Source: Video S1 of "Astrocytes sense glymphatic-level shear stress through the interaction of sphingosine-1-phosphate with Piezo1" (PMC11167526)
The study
The authors grow primary cortical astrocytes from newborn mice in parallel-plate flow chambers, push medium over them with syringe pumps at calibrated rates, and measure intracellular calcium.

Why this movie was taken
It is part of the characterisation of the cultures. The cells come from GFAP-Cre::GCaMP6f mice, so the calcium sensor GCaMP6f is made in cells in which the GFAP promoter has driven Cre. It is a single greyscale fluorescence channel (488 nm excitation, FITC filter); brighter means more calcium, but with one wavelength, brightness also depends on sensor concentration and cell volume. Flow at a range of shear rates is applied during the recording; the routine protocols use 10 or 30 s pulses a few minutes apart, but the exact sequence, medium and pulse times for this movie are not given, and no flow marker is visible in the two frames seen. The printed clock runs from 0.00 to 2149.12 sec, about 5.8 s per distinct frame on average (inferred). No scale bar is visible.

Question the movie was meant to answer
Does GCaMP6f fluorescence in these cells change during the flow recording, and if so, in which cells, when and for how long?

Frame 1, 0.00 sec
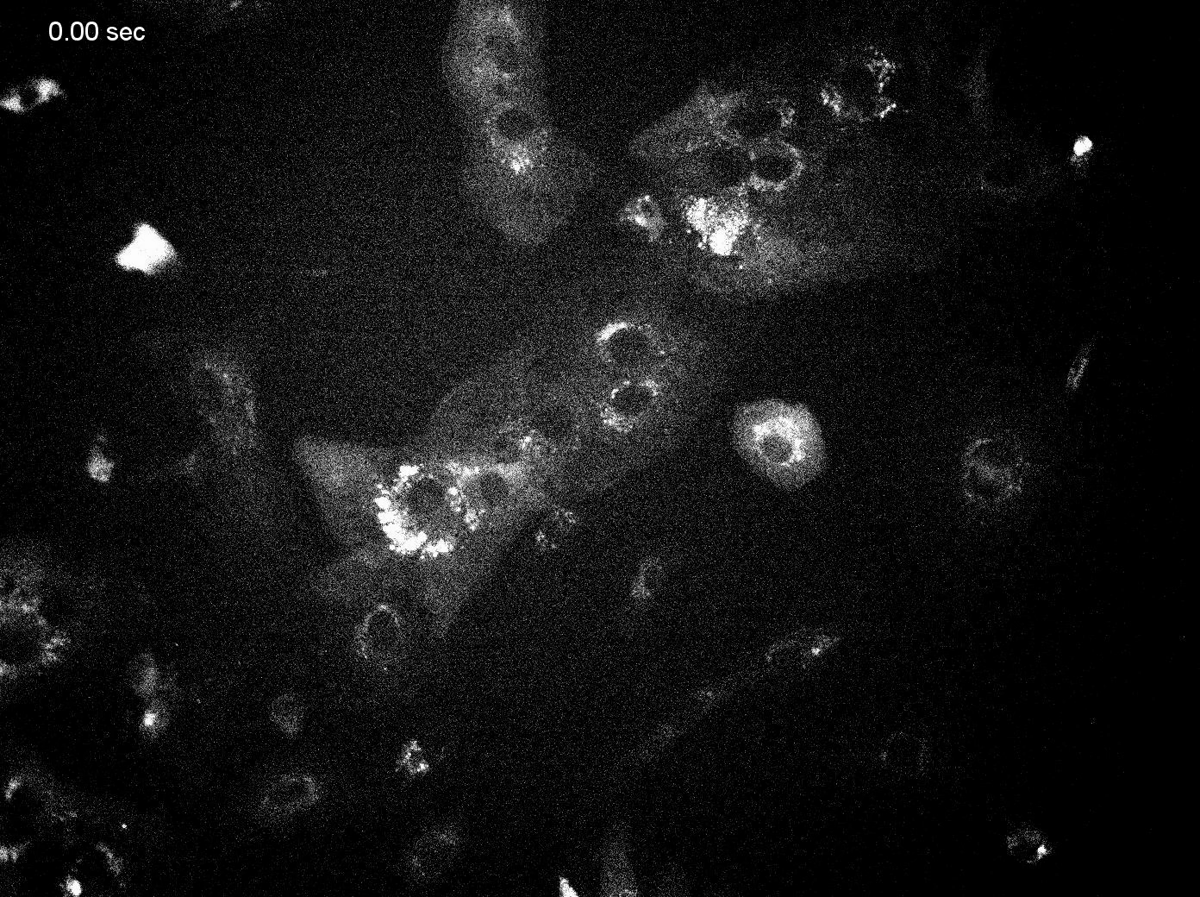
These are cultured cortical astrocytes, flat cells in which Cre driven by the GFAP promoter has switched on the calcium sensor GCaMP6f. Astrocytes in general keep cytosolic calcium near 100 nM by pumping it out across the plasma membrane and into the ER. In other work, mechanical force raises it through stretch-sensitive channels such as Piezo1 and TRPV4, or through released ATP acting on P2Y receptors, with IP3 then emptying the ER; gap junctions and ATP can pass the signal to neighbours. The experiment asks whether fluid shear engages such a response here.

At time zero most of the cells look to be at rest: their broad, thin cytoplasm is barely brighter than background, and their nuclei are darker still, as expected if the sensor is largely excluded from them. The intense granules packed around several nuclei are probably sensor aggregates or autofluorescent lysosomes, so I would not read them as calcium. One compact, rounded cell is brighter throughout its cytoplasm, from higher calcium, more sensor or simply greater thickness; a single frame cannot separate these. The small saturated bodies may be dying cells or debris. Dark areas could be empty or hold cells with little sensor, so silence there is uninformative.

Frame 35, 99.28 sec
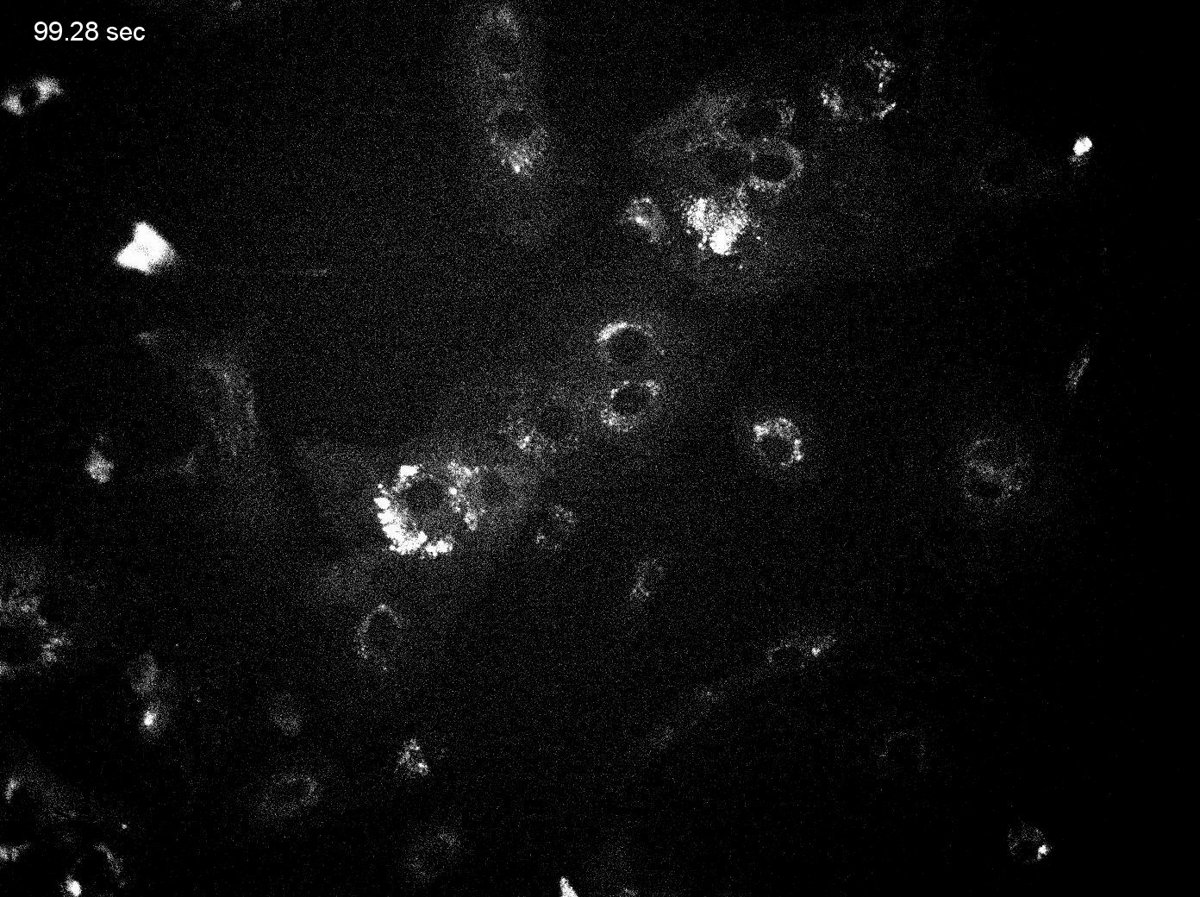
The compact, rounded astrocyte is cycling its calcium. GCaMP6f in its cytoplasm is raised at the start, peaks at about 6, 18 and 41–47 s, and stays low from 58 s to now. Its outline and perinuclear granules persist, so its initial brightness was mostly calcium, not thickness or extra sensor. Such repeated rises probably reflect IP3-driven ER release, with SERCA and plasma-membrane pumps clearing each within about 6–12 s; membrane influx could contribute. Other cells flash too, but not in step with it: the small cell below the large polygonal one at 23 s, and parts of the central cluster. This looks cell-autonomous, and without pulse times it cannot be assigned to flow.

The broad, flat cells instead dim gradually together. They may be settling from a raised calcium level, which would weaken my earlier reading of rest at time zero. The cell-free medium also loses about a third of its brightness, however, so bleaching accounts for at least part of this. Their granules stay bright as the cytoplasm fades, supporting the view that these do not report cytosolic calcium.

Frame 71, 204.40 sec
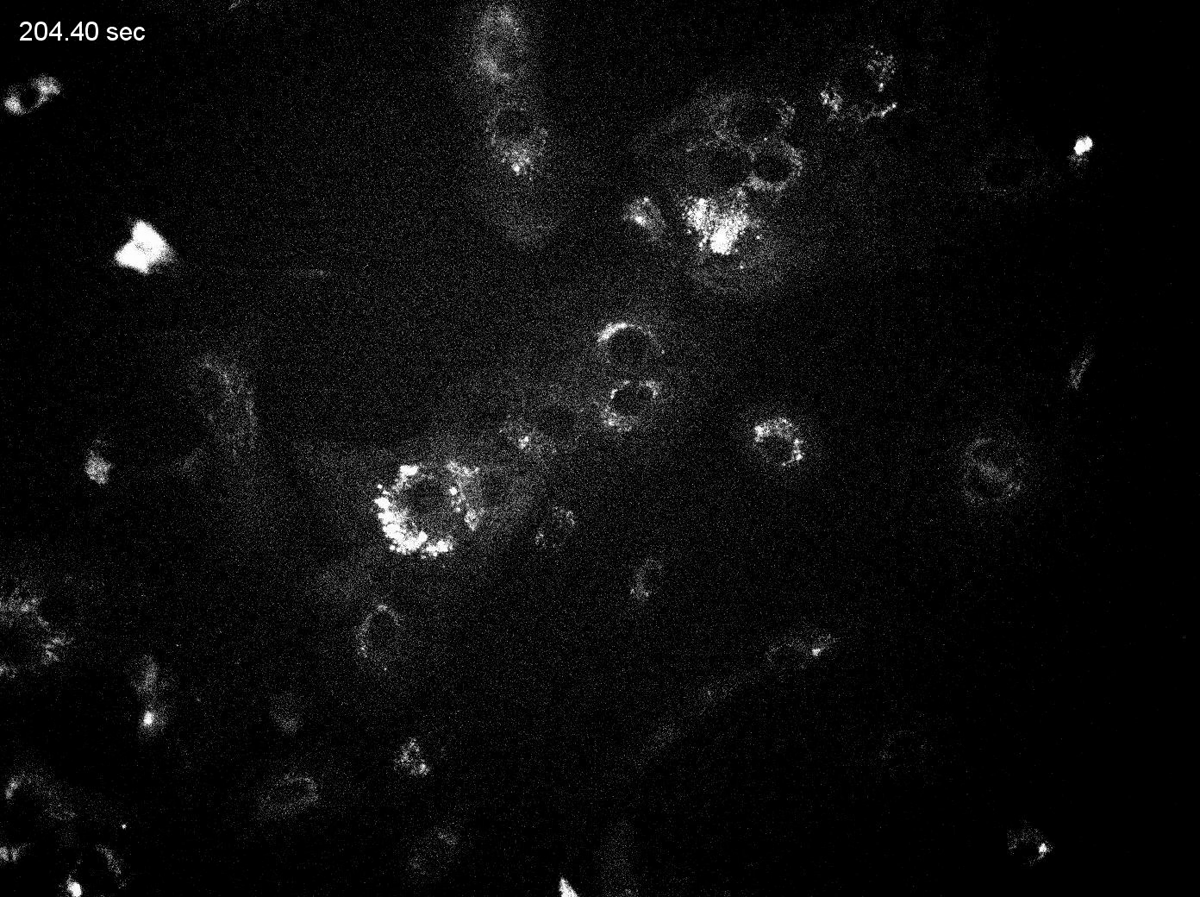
Several flat astrocytes now produce brief calcium rises, each at its own time and often in only part of the cell. Around 134 s, GCaMP6f brightens along one edge of the upper cell cluster, and at 140 s it flashes around one nucleus of the cell at the top edge. Near 169 s it brightens in two patches flanking the most granule-rich cell, gone by 187 s. By then the cytoplasm beside the upper cluster's granule-packed cell has risen, and it is weaker now, while the top-edge cell has brightened again and remains raised.

The granules and outlines barely change, so these are probably calcium events: local IP3-driven ER release or membrane influx, cleared by pumps before the whole cell is involved. The paired patches could belong to one cell or to two coupled neighbours.

These flat cells clearly still have responsive sensor, so their earlier dimming was not a loss of signalling. The staggered timing, with no jump in the medium's brightness or in focus, looks like spontaneous activity rather than a common response to flow.

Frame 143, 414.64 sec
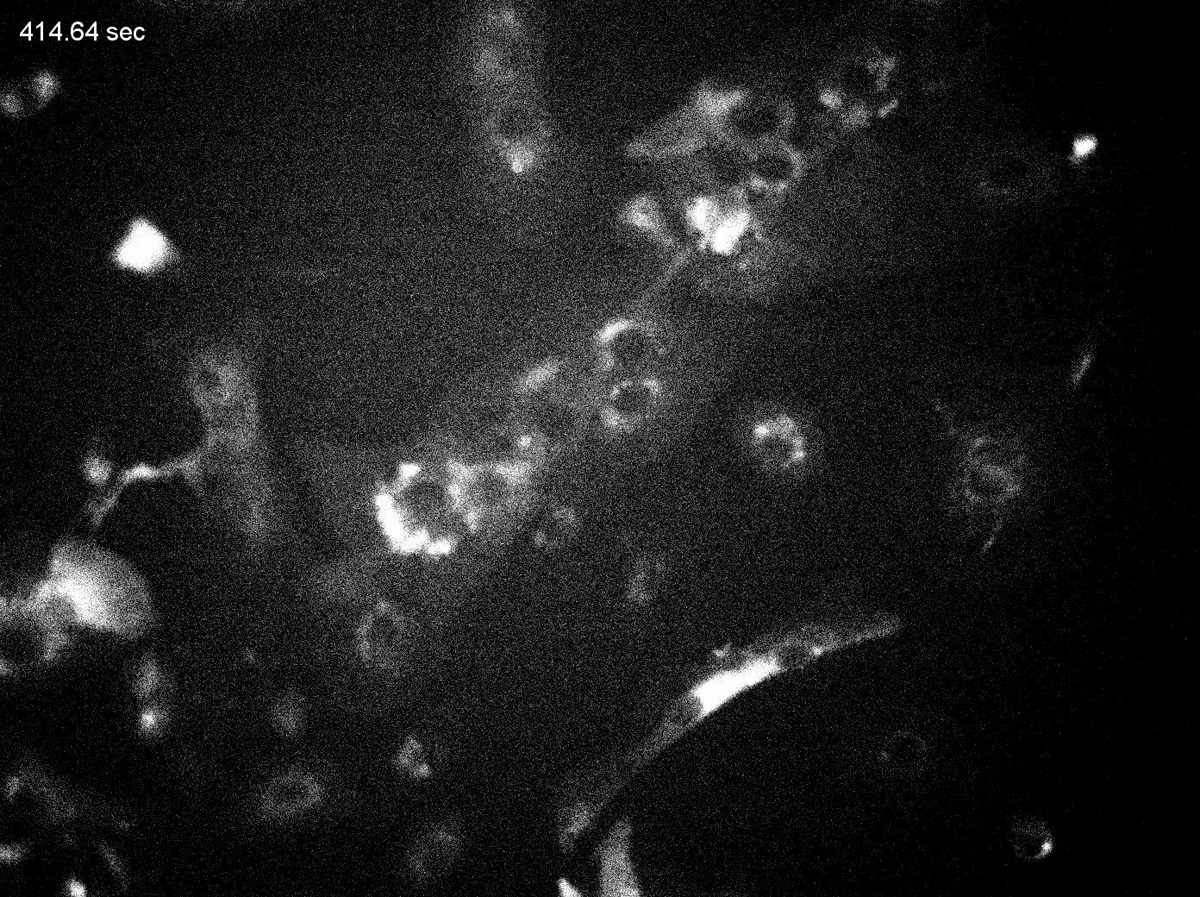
Many astrocytes now raise calcium together after nearly three minutes with only small local events. GCaMP6f is low to 409 s, then within one 6 s frame the long, curved cell goes from a faint thread to near saturation around its dark nuclei, a broad cell fills in near the left edge, and a branched process and parts of the upper cluster light up.

In the same frame the cell-free medium becomes about three times brighter right across the illuminated field, and focus jumps so that the granules blur. Fresh, unbleached medium arriving under pressure would do both, so this is probably the start of a flow pulse. Illumination or gain cannot explain it, because the granules do not brighten threefold.

Responders are scattered, so a shared stimulus is more likely than one wave through gap junctions, though diffusing ATP, which in other work carries calcium rises between cultured astrocytes (PMC5640625), could add to it. Underneath, probably, Piezo1 or TRPV4 influx or P2Y-driven ER release is outrunning the pumps.

The isolated granule-ringed cell has barely responded so far. The newly visible cells confirm that dark areas held quiet, sensor-bearing astrocytes.

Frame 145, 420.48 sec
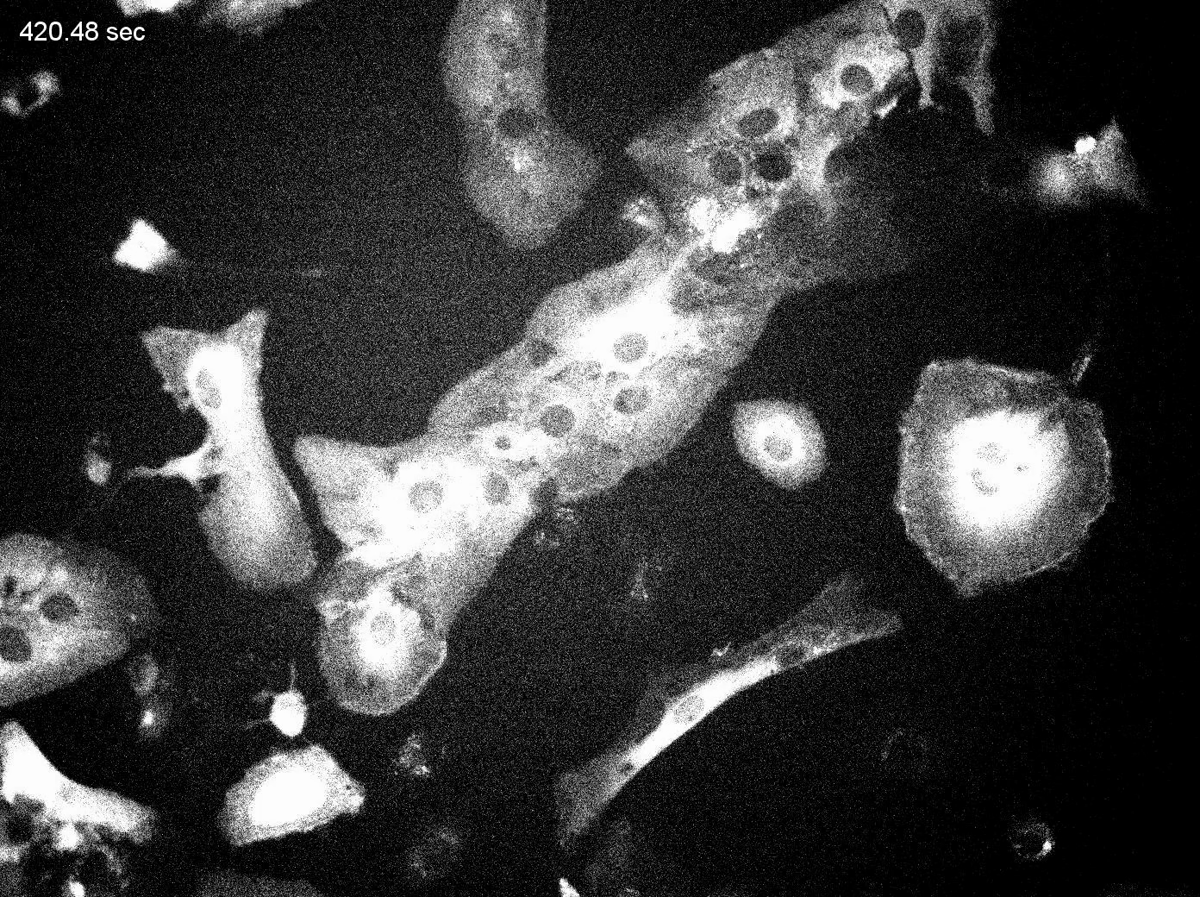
Nearly every recognisable astrocyte has now raised its cytosolic calcium. Within 6 s, GCaMP6f fills the central cluster, the large polygonal cell to its right and several separate cells that were almost invisible. The medium was already close to its new brightness in the previous frame, so neither its arrival nor the sharpening focus could fill whole cytoplasms.

Many responders are separated by clear gaps, so gap junctions alone cannot explain the spread. A shared stimulus, probably flow, fits best, although ATP released into the medium could contribute. Such a large, cell-wide rise probably combines influx with IP3-driven ER release amplified by calcium itself. Brighter perinuclear zones may simply be thicker cytoplasm.

Cells differ in delay, and calcium takes seconds to spread within them. The left-edge cell, bright only in its upper part a frame ago, now fills below while that upper part dims slightly, and the long curved cell is still brightening toward its lower end. The isolated granule-ringed cell fills now with the majority, so its silence 6 s ago was only a short delay.

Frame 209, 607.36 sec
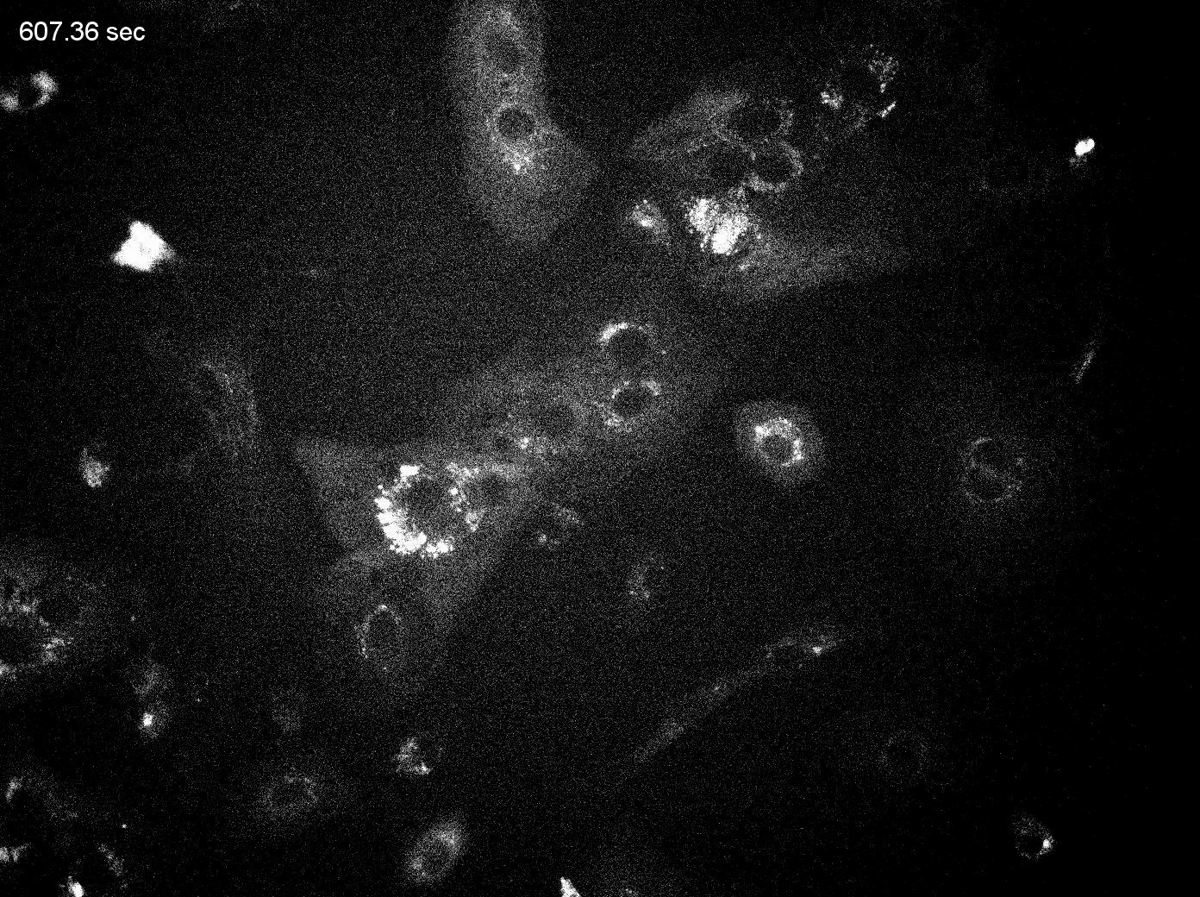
The astrocytes are clearing their calcium load, each on its own schedule. Cells in and beside the upper cluster fill last, at 426–438 s. By 455 s the long curved cell has faded while the large polygonal cell and central cluster are still bright; most cells fall steeply by 479 s, and GCaMP6f then sinks more slowly to near baseline. SERCA and plasma-membrane pumps have probably overtaken release and influx as IP3 fell and channels closed or inactivated. Late joiners fit ATP passing between cells, or simply slower responses.

A small spiky body over the polygonal cell's paired nuclei flashes at 479, 496 and 526 s, each time gone within a frame. Its edge is sharp and the surrounding cytoplasm hardly changes, so it may be a separate small cell lying there; a tightly confined perinuclear ER release site is the alternative. The small cell below the polygonal cell rises again every 12–20 s or so until about 596 s.

The granules re-emerge unchanged, further evidence that they do not report calcium. The medium fades steadily to about two-thirds of its peak and focus recovers, as expected if fresh medium has stopped arriving. No second step or culture-wide rise follows, so absent flow explains the quiet better than refractory cells.

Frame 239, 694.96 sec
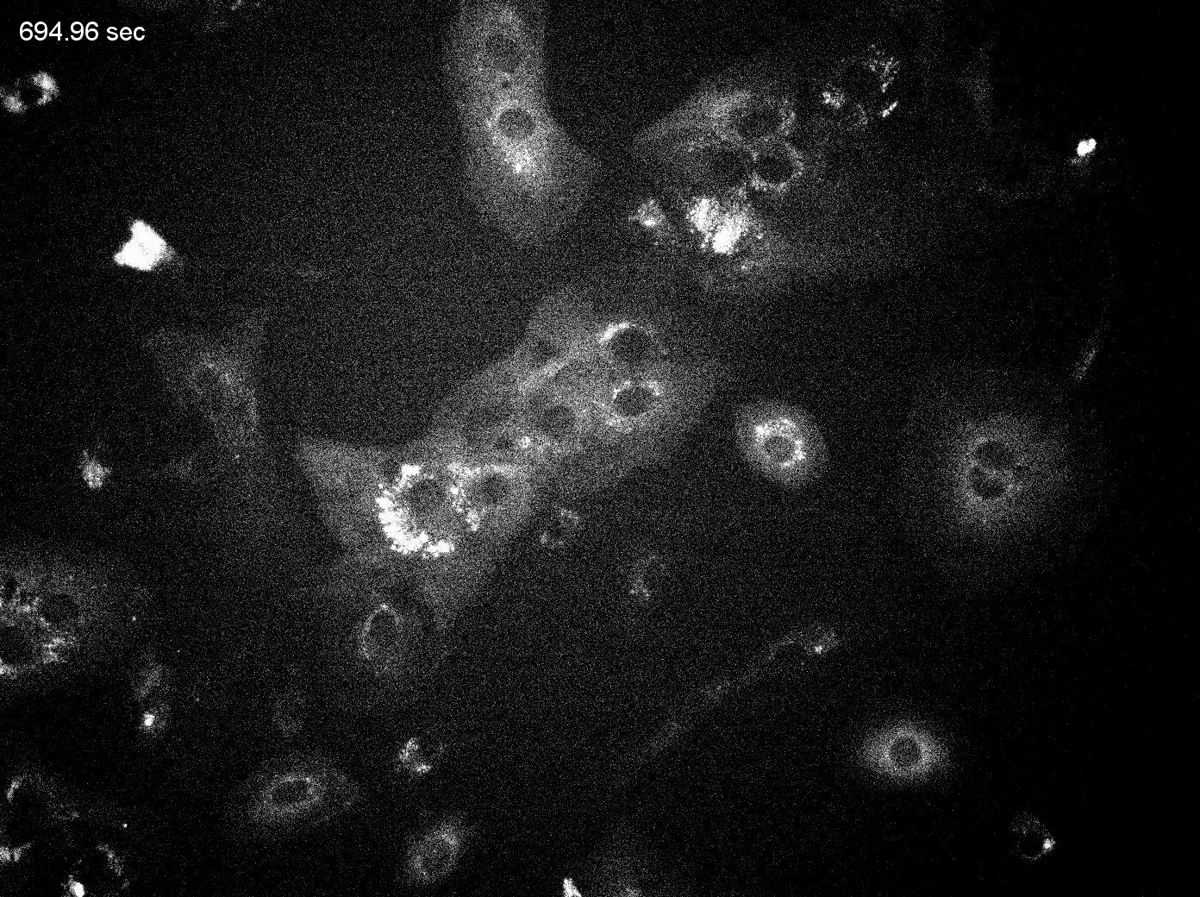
The astrocytes mount a second culture-wide calcium rise, about 200 s after the first. At 613 s the medium jumps by about half and focus blurs again, and in that same frame GCaMP6f already brightens the binucleate polygonal cell, much of the central cluster, the left-edge cell and the isolated granule-ringed cell; most others join by 625 s. This coincidence makes a flow pulse the likely stimulus. Stores and receptors had recovered enough to respond again, though the population rise is only about two-thirds of the first.

The order of response is not fixed. The long curved cell, first last time, now waits until 619–625 s and flares again at 642 s. The isolated granule-ringed cell, bright at 613 s, dips by 619 s and refills by 631 s, perhaps an initial influx followed by slower IP3-driven release. The upper cluster fills progressively to 637 s, ending in a bright cell at its far end, perhaps by local relay or ATP.

Pumps have probably overtaken release and influx: most cells fall steeply by 677 s, though the central cluster and polygonal cell remain slightly raised. The small cell below the polygonal cell fires with the rise and then alone at 695 s. The spiky body over the polygonal cell's nuclei does not flash this time.

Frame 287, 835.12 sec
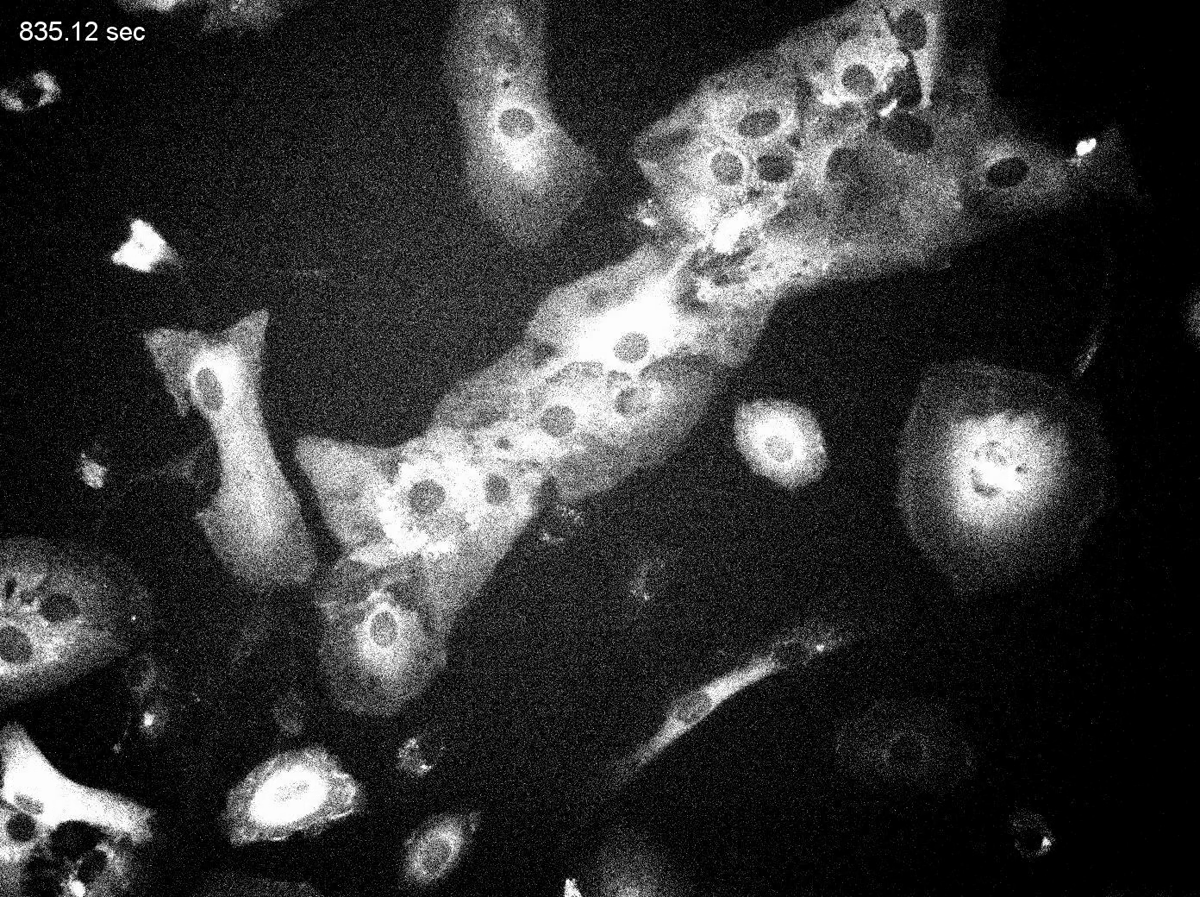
The astrocytes mount a third culture-wide calcium rise, about 200 s after the second. At 818 s the medium brightens by half within one frame and focus blurs, while only the strip beside the upper cluster's granule-packed cell, part of the upper cluster, the left-edge cell and the long curved cell have clearly risen. By 823 s GCaMP6f fills the polygonal and waisted cells and most of both clusters, and by 835 s nearly every cell, including many with no visible contact. The medium change thus comes with, or just before, the calcium rise, which strongly favours a flow pulse over a shared intrinsic rhythm.

The isolated granule-ringed cell rises only slightly at 818 s and fills by 835 s, so a weak first phase precedes its full response. The amplitude is close to the second, so repeated rounds have not exhausted ER stores or silenced the receptors and channels involved. Influx and IP3-driven release, perhaps reinforced by ATP, probably act together.

Before it, GCaMP6f and the medium both decline to 812 s. Calcium rises briefly near 724 s in the strip, and the small cell below the polygonal cell fires alone at 724 and 771 s, so it has some activity of its own.

